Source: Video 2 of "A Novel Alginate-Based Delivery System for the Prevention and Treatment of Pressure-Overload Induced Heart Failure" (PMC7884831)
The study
The authors enclose the neuropeptide α-CGRP in alginate microcapsules about 200 µm wide, test the capsules on cultured cells, and then test them in mice whose aorta has been surgically narrowed.

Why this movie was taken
It is part of the cell toxicity tests. Mouse cardiac muscle HL-1 cells, grown to confluence on gelatin and fibronectin, were loaded with the calcium indicator dye Fluo-4AM (green, brighter when calcium rises) and filmed in Hanks' solution with a 10x objective on an EVOS microscope. Two videos exist: one at 0 h (baseline) and one 60 min after adding alginate-α-CGRP microcapsules (10 µM α-CGRP). From the file order this is probably the 60 min one, but no label confirms it. Single panel; no clock or scale bar is visible, and the frame interval is not stated. The paper does not explain the small red spots; they may mark saturated pixels.

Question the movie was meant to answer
Do the cells show contraction or calcium changes under this condition, and if so, where and with what timing?

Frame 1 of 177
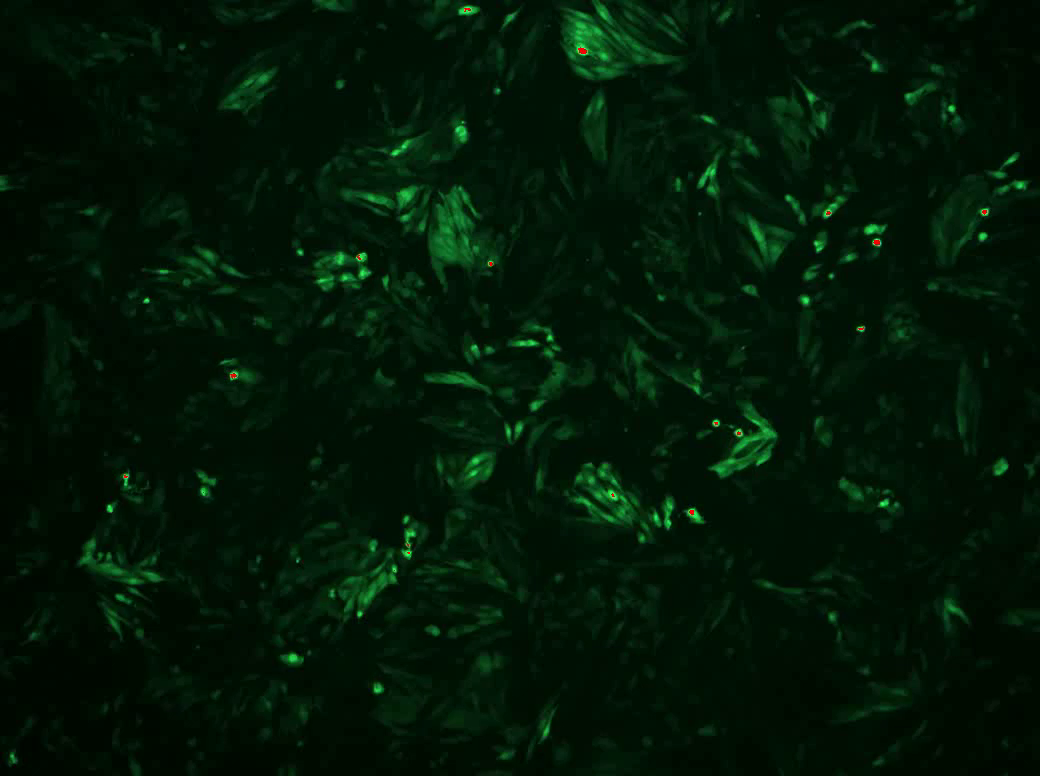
HL-1 cells are an atrial muscle line that, in other work, can beat spontaneously. Pacemaker currents bring the membrane to threshold, L-type channels admit calcium, and this triggers ryanodine receptors to release much more from the sarcoplasmic reticulum. The calcium lets myosin pull on actin until SERCA and the sodium-calcium exchanger clear it, while gap junctions pass excitation between neighbours. A healthy coupled sheet should therefore flash with Fluo-4 and shorten rhythmically. α-CGRP can act on cardiac cells through the CLR/RAMP1 receptor, raising cAMP and potentially strengthening or quickening this cycle. The test asks whether the cells keep working, probably after an hour with the capsules, though no capsule is recognisable here.

At this moment the sheet is a patchwork. Spindle-shaped cells lie side by side in fan-like bundles, and several bundles are bright as groups, while much of the culture, presumably also covered by cells, is dim. Bright groups may be coupled cells caught mid-transient, or simply cells that are thicker or took up more dye; one frame cannot separate these. Scattered small, round, very bright cells, many with probably saturated centres, may be detached or dying cells with calcium overload, or just compact, dye-rich ones. Beating cannot yet be judged.

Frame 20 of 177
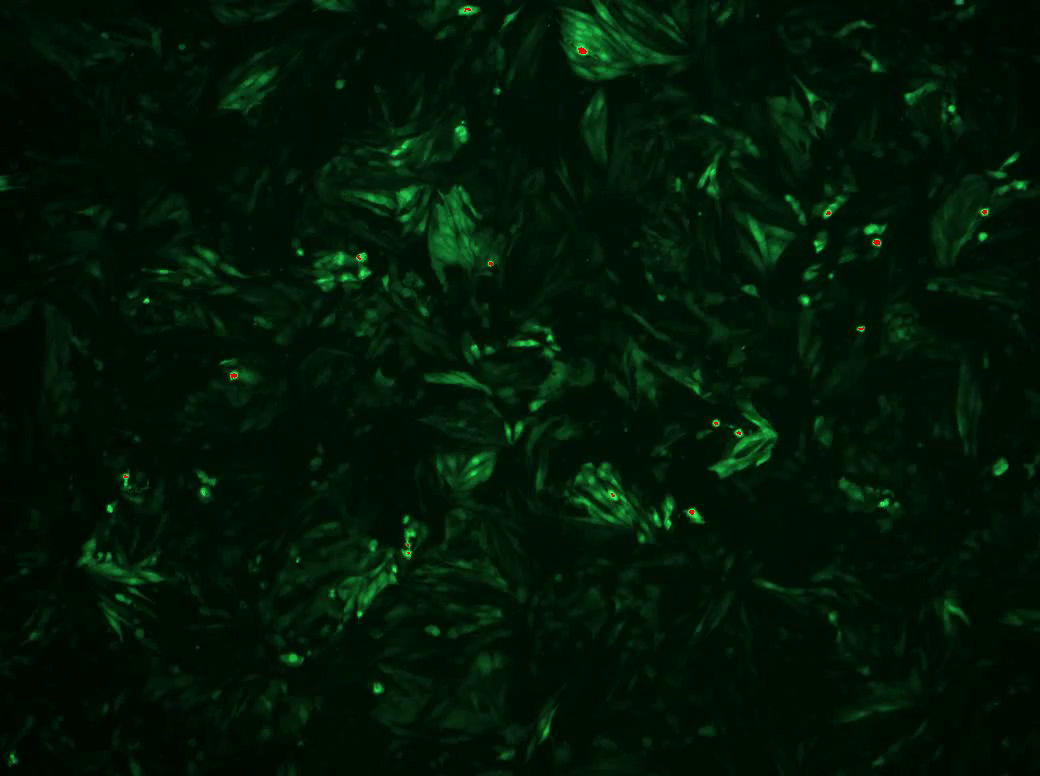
Single cells are already cycling calcium while the large bundles hold steady. A round cell near the lower-left edge, faint at frame 6, lights up at frame 11 and is dim again within a few frames. A spindle cell beside the large central bundle rises and falls around frame 7, and small cells in the fan above that bundle follow near frames 11 and 19. About forty such brief rises occur in this stretch, scattered over the culture. They probably report calcium release from stores, entry through channels, or both, followed by clearance; Fluo-4 does not tell which.

No rise spreads through a bundle, and neighbours stay at their own level. The sheet is therefore active but not working as one excitable unit, as a coupled, paced sheet would.

The bright bundles keep their signal throughout, so lasting differences in dye loading, thickness or resting calcium explain the patchwork better than one shared transient. The round, near-saturated cells also hold their signal, which fits either sustained calcium overload or dense dye. The spindle cells keep their length and position, so calcium rises occur here without visible contraction. No effect of α-CGRP can be read from this.

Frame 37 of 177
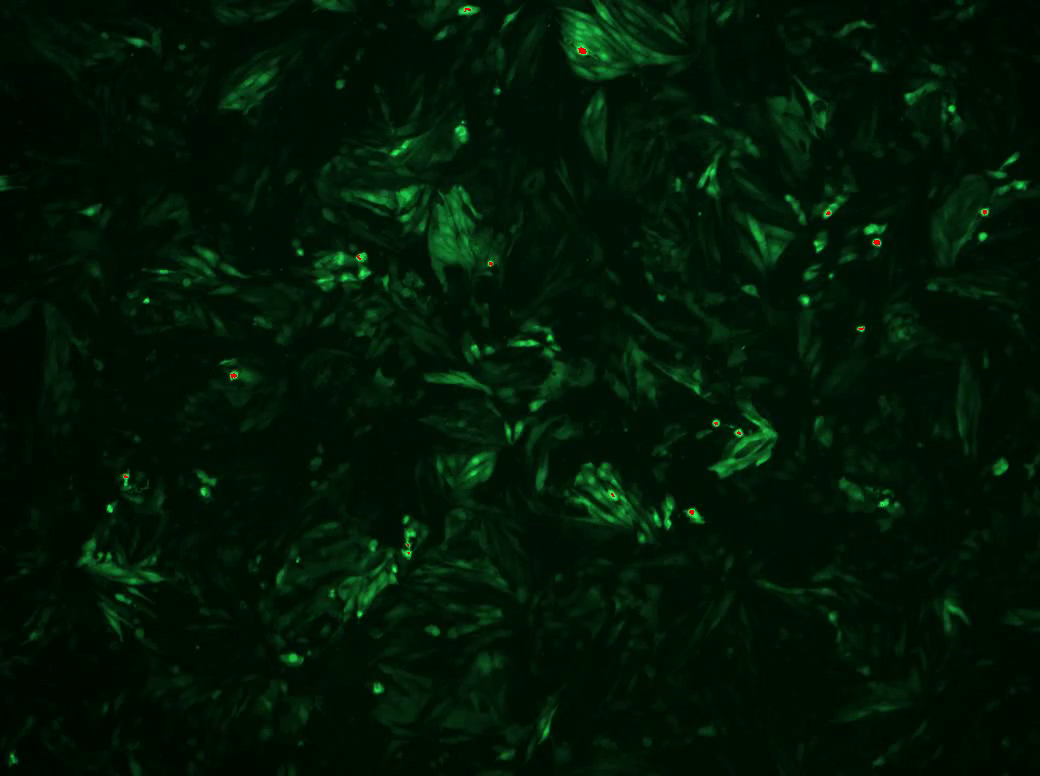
Single-cell calcium firing continues, and one cell now fires for the second time. The spindle cell beside the large central bundle, which rose near frame 7, rises again near frame 32 and falls within about five frames, so this is a repeating transient and not dye loss. Elsewhere a spindle cell in the sparse lower-right region stays high from about frame 21 to 27, a compact cell close to it flashes at frame 28, a round cell near the lower-left edge flashes at frame 32, and a spindle cell in the sparse upper-left region is near its peak at frame 37.

The different times and durations suggest that each cell sets its own release and clearance. Nothing sweeps from cell to cell, and the large bundles neither flash nor shorten.

The steady signal carries some information too. Fluo-4AM becomes fluorescent only after esterases inside the cell cut it, and the product stays in only if the membrane is intact. The bright spindle cells therefore probably remain sealed, holding a steady resting calcium. The near-saturated round cells are also unchanged, though saturation could hide a further rise. Without a frame interval, the firing cannot be expressed as a rate or assigned to α-CGRP or the capsules.

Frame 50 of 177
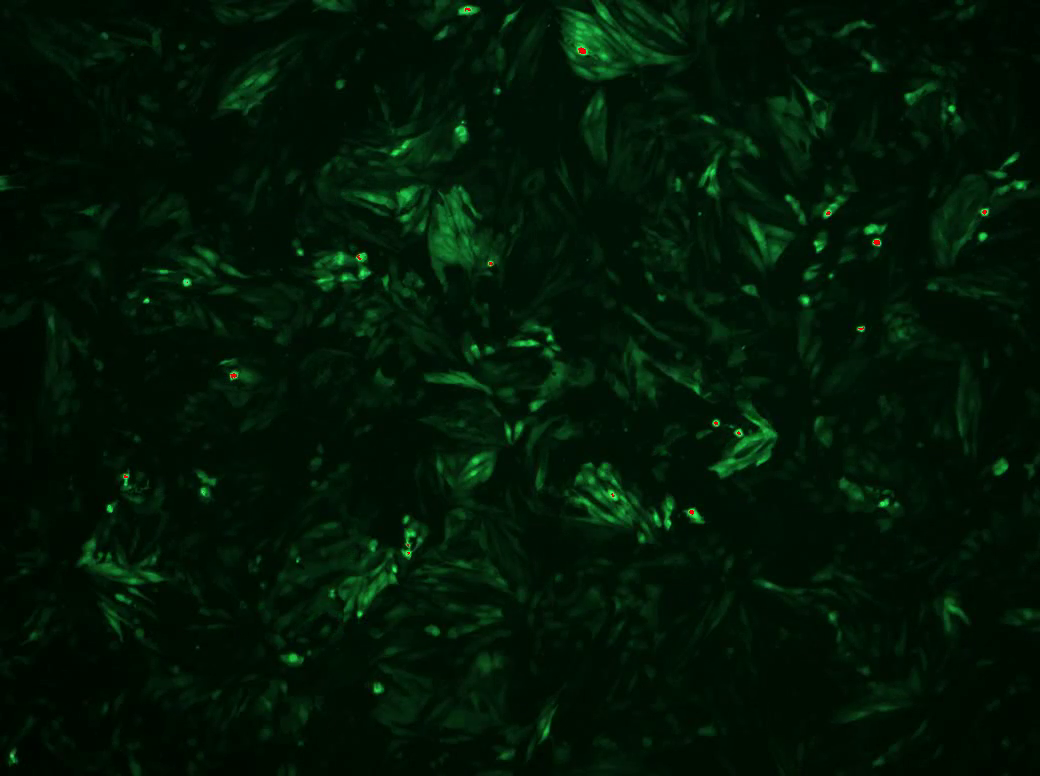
Another cell joins the scattered calcium firing, with one of the strongest rises so far. A small round cell in the left-hand spindle bundle, faint at frame 47, is bright at 48 and reaches near-saturation by 50. Fluo-4 therefore probably reports a sudden, large calcium rise by store release or entry. The cell keeps its position and outline as it brightens, which argues against it drifting into focus. The spindle cells touching it stay at their own level, so no wave crosses the gap junctions here.

Other cells fire independently over the same stretch: a compact cell in the upper-left region near frame 38, a small cell at the lower edge of the lower-left fan near 42, a cell below that fan near 45 and several others. They lie far apart and follow no moving front, which fits local oscillators better than a shared pacemaker. Most of the field, including the dark central area, does not brighten with them.

The large bundles neither flash nor shorten. These changes cannot be attributed to α-CGRP.

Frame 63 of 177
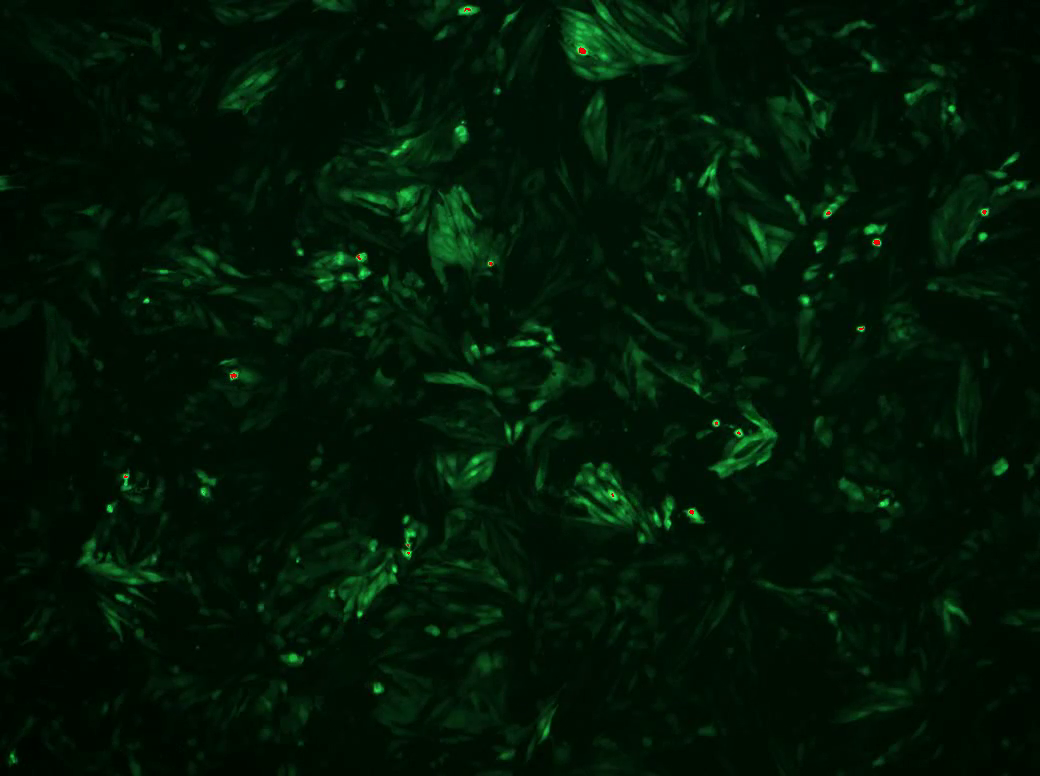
The small round cell in the left-hand spindle bundle has completed a calcium transient: its Fluo-4 signal, near saturation at frame 50, collapses by frame 52 and stays low through frame 63, leaving the cell visible in place at almost its earlier level. That return to the starting level fits calcium clearance with the dye kept inside, better than a rupturing membrane.

Other cells meanwhile repeat. The spindle cell beside the large central bundle peaks near frame 59, having peaked near 7 and 32, so its intervals are about 25 and 27 frames. The compact cell in the sparse lower-right region flashes at 58, thirty frames after its flash at 28. Such even spacing suggests an internal clock: stores that refill and release again once a threshold is reached, or a slow pacemaker current in each cell.

The two rhythms differ, and neighbours stay steady beside both cells. Each is therefore probably poorly coupled through gap junctions, or its signal is too small to bring neighbours to threshold. No spindle bundle visibly shortens. Many transients pass within a few frames, so others could be missed.

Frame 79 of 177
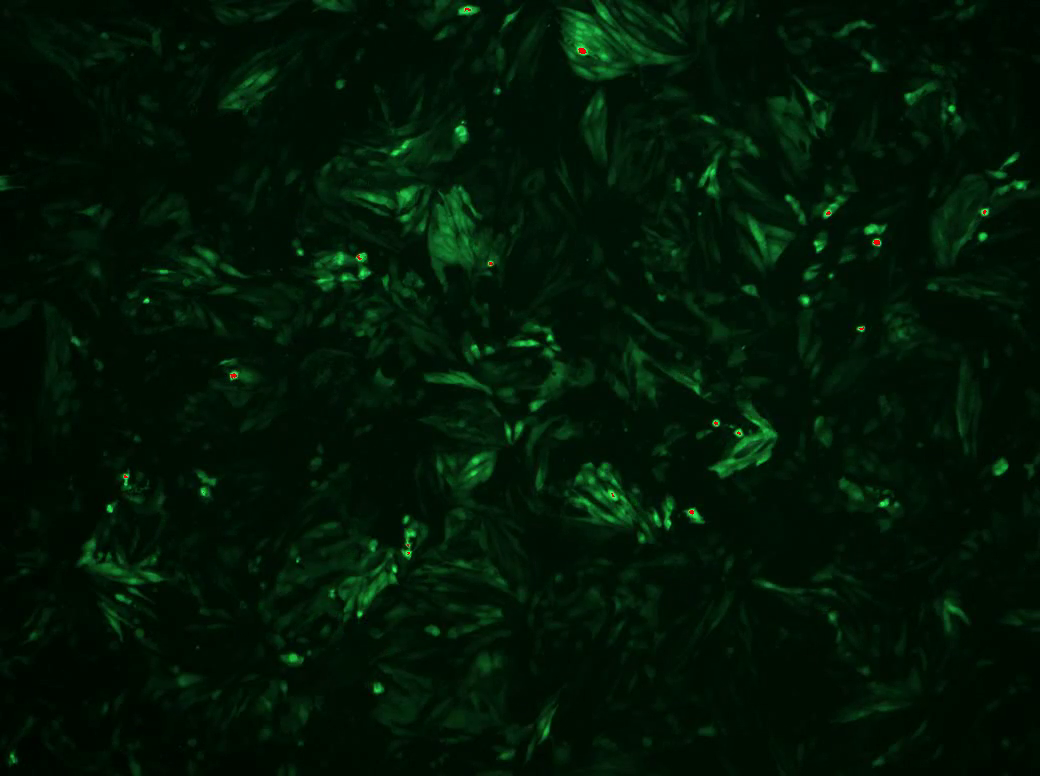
Single cells keep cycling calcium, each on its own schedule, while the large bundles stay level. In the small central cluster, one compact cell at the upper edge has brightened slowly for many frames. It then rises sharply at about frame 68, plateaus to 72 and is back near its starting level by 76. A slow climb followed by a sudden discharge is what a store filling to its release threshold would produce, or a membrane drifting toward firing threshold. Cells touching it show no matching delayed rise, again suggesting that the signal fails to cross gap junctions or does not bring neighbours to threshold.

Two other cells repeat. The round cell near the lower-left edge that flashed at 32 flashes again at 71. A small cell near the left margin, which fired near frame 25, is bright again at frame 79, its fall not yet seen.

Repeats in separate places at unrelated times fit independent oscillators better than one pacemaker driving the culture. Stress-related calcium leak could still set some of them going. The large spindle bundles keep their brightness and shape, with no visible shortening, and nothing here isolates a peptide effect.

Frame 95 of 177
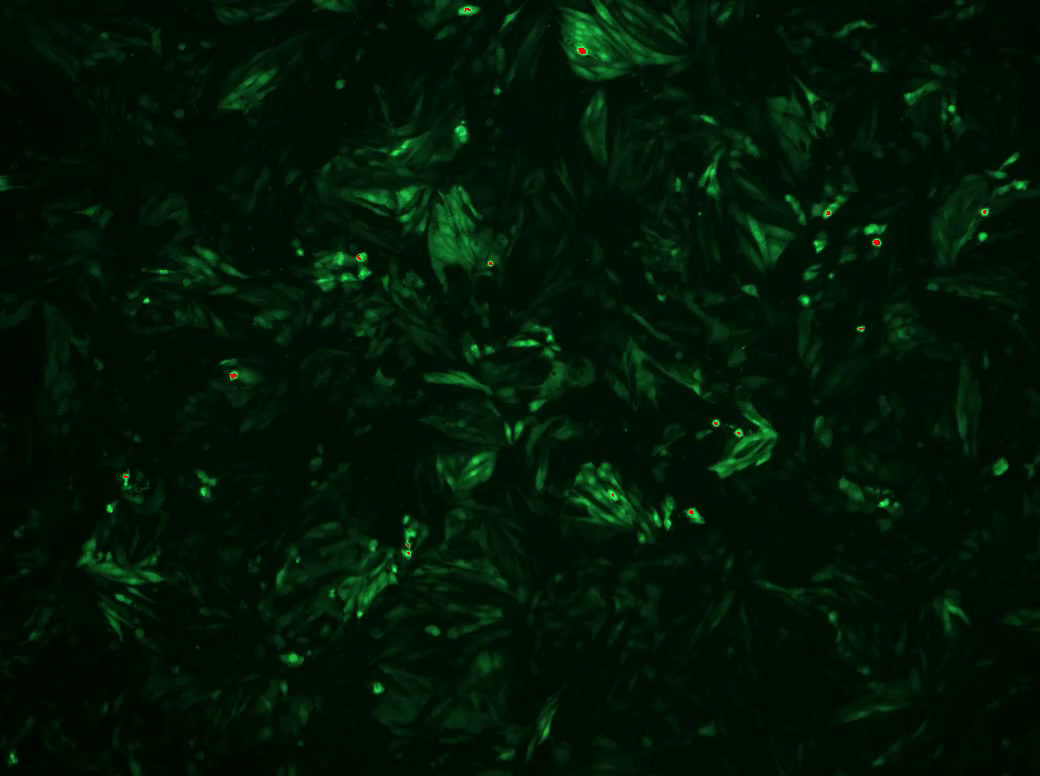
Calcium cycling continues as repeated single-cell events while the large bundles rest. The small cell near the left margin, bright at frame 79, is dim by frame 82, completing its second transient. A compact cell below the lower-left spindle fan, which also fired near frame 10, fades over the same frames. The return to low signal followed by renewed firing fits calcium clearance by pumps and exchangers, not loss of dye.

Other cells then take their turn. The spindle cell beside the large central bundle peaks near 83, its fourth transient at nearly even spacing. The compact cell in the sparse lower-right region flashes at 89, again close to thirty frames after the last. A small cell at the lower edge of the lower-left fan flashes near frame 92, after firing near 42 and 63, and a slender cell along the fan's outer left side is bright at 95, after firing near 37. These last two lie close together, but their intervals differ and the rest of the fan does not follow, so separate sources are likelier than a conducted beat.

No bundle visibly shortens. These cells can raise and clear calcium repeatedly, but coordinated contraction is not evident, and a peptide effect cannot be judged.

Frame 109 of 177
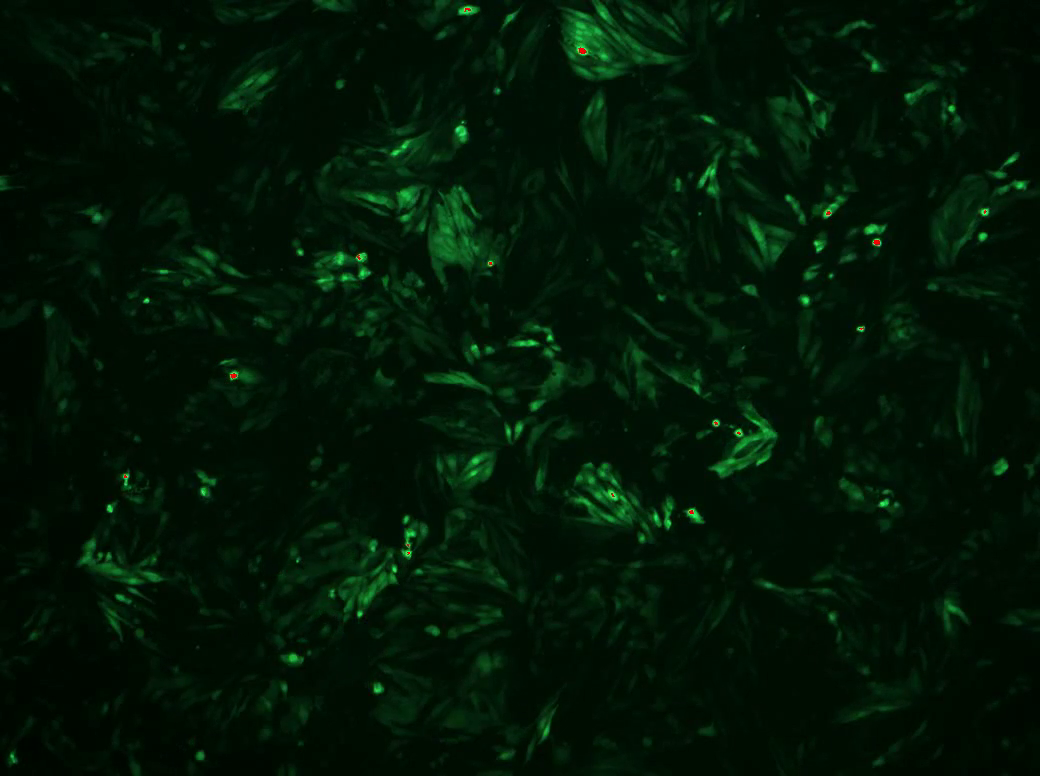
Calcium cycling remains local, with no sign that the sheet is starting to beat together. The slender cell on the outer left side of the lower-left fan, bright at frame 95, dims within the next few frames and stays low, consistent with calcium clearance.

Activity then appears elsewhere. A small round cell in the sparse upper-left region, barely visible through about frame 107, is suddenly bright at frame 109, while the spindle cell touching it stays at its resting level. The round cell near the lower-left edge is also bright at 109. This one is a repeat: it flashed at 32 and 71, so its intervals are about 39 and 38 frames. Such regularity fits an oscillator within the cell, such as store refilling and release, better than a random leak through damaged membrane. The two cells fire together by coincidence more probably than by conduction, because they lie far apart with quiet cells between them and the lower-left one is keeping its own rhythm.

The large bundles keep their signal and shape, so no coordinated contraction is evident.

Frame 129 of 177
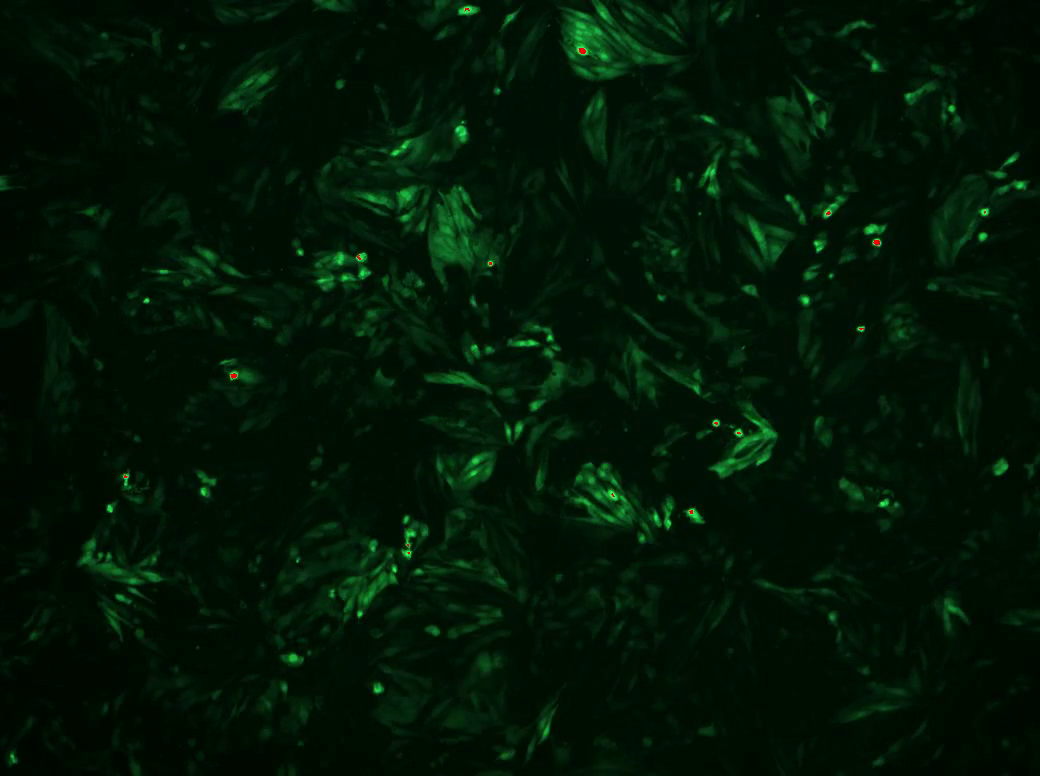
Single cells still cycle calcium independently of the resting bundles. The small round cell in the sparse upper-left region, bright at frame 109, is dim by about frame 112. The round cell near the lower-left edge also returns to its faint resting level early in the interval, as it did after its earlier flashes, so clearance is likelier than dye loss there.

From about frame 115 the upper-left region brightens again, but this time in the spindle cell that touches the round one. Its Fluo-4 signal peaks near 118 and declines slowly through 126. This spindle cell also fired near 37 and 84, when the round cell was silent, so its rise is probably its own next cycle and not spread from its neighbour. Its transient lasts far longer than the round cell's two or three frames, which suggests slower clearance or more prolonged entry.

Elsewhere the rhythms hold: the spindle cell beside the large central bundle peaks near 110, and the compact lower-right cell flashes at 119, thirty frames after 89. The large bundles keep their signal and length, so neither conducted excitation nor contraction is evident.

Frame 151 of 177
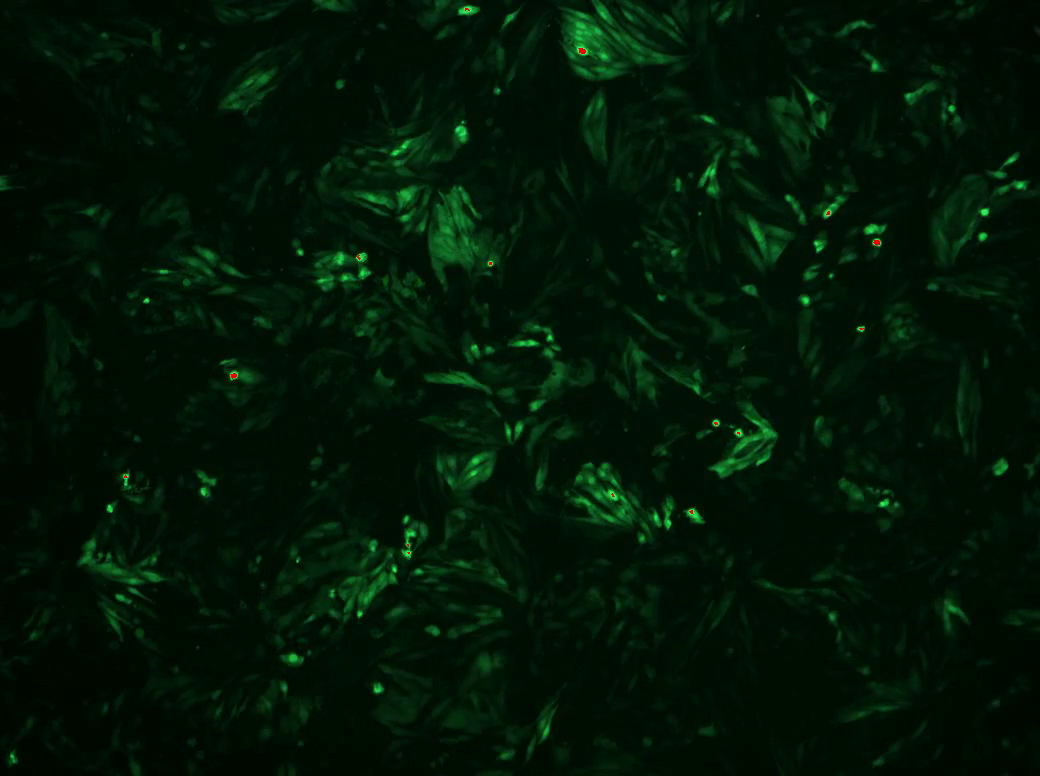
Single cells keep firing on their own. One of the strongest events comes from a compact cell just below and to the left of the large central bundle. Its Fluo-4 signal has crept upward since about frame 105, accelerates by 133, saturates at 136, falls steeply after 140 and is back to its first-frame level by about 145. A slow climb before a sudden discharge suggests stores filling, or the membrane drifting, toward a threshold. The return to its original level argues against membrane failure with dye loss. The cells around it show no rise that follows, so neither an electrical beat nor a slow IP3 or ATP signal is visible leaving it.

The small round cell in the left-hand spindle bundle flashes again from about frame 144 to 147. It is in the same place, with the same round outline, as the flash near frame 50, so this is a second transient in one cell, almost a hundred frames later. The round lower-left cell also fires again at 147, about 38 frames after its last flash.

Each cell therefore keeps its own interval, some short and some long. No bundle shortens, so coordinated beating remains unsupported.

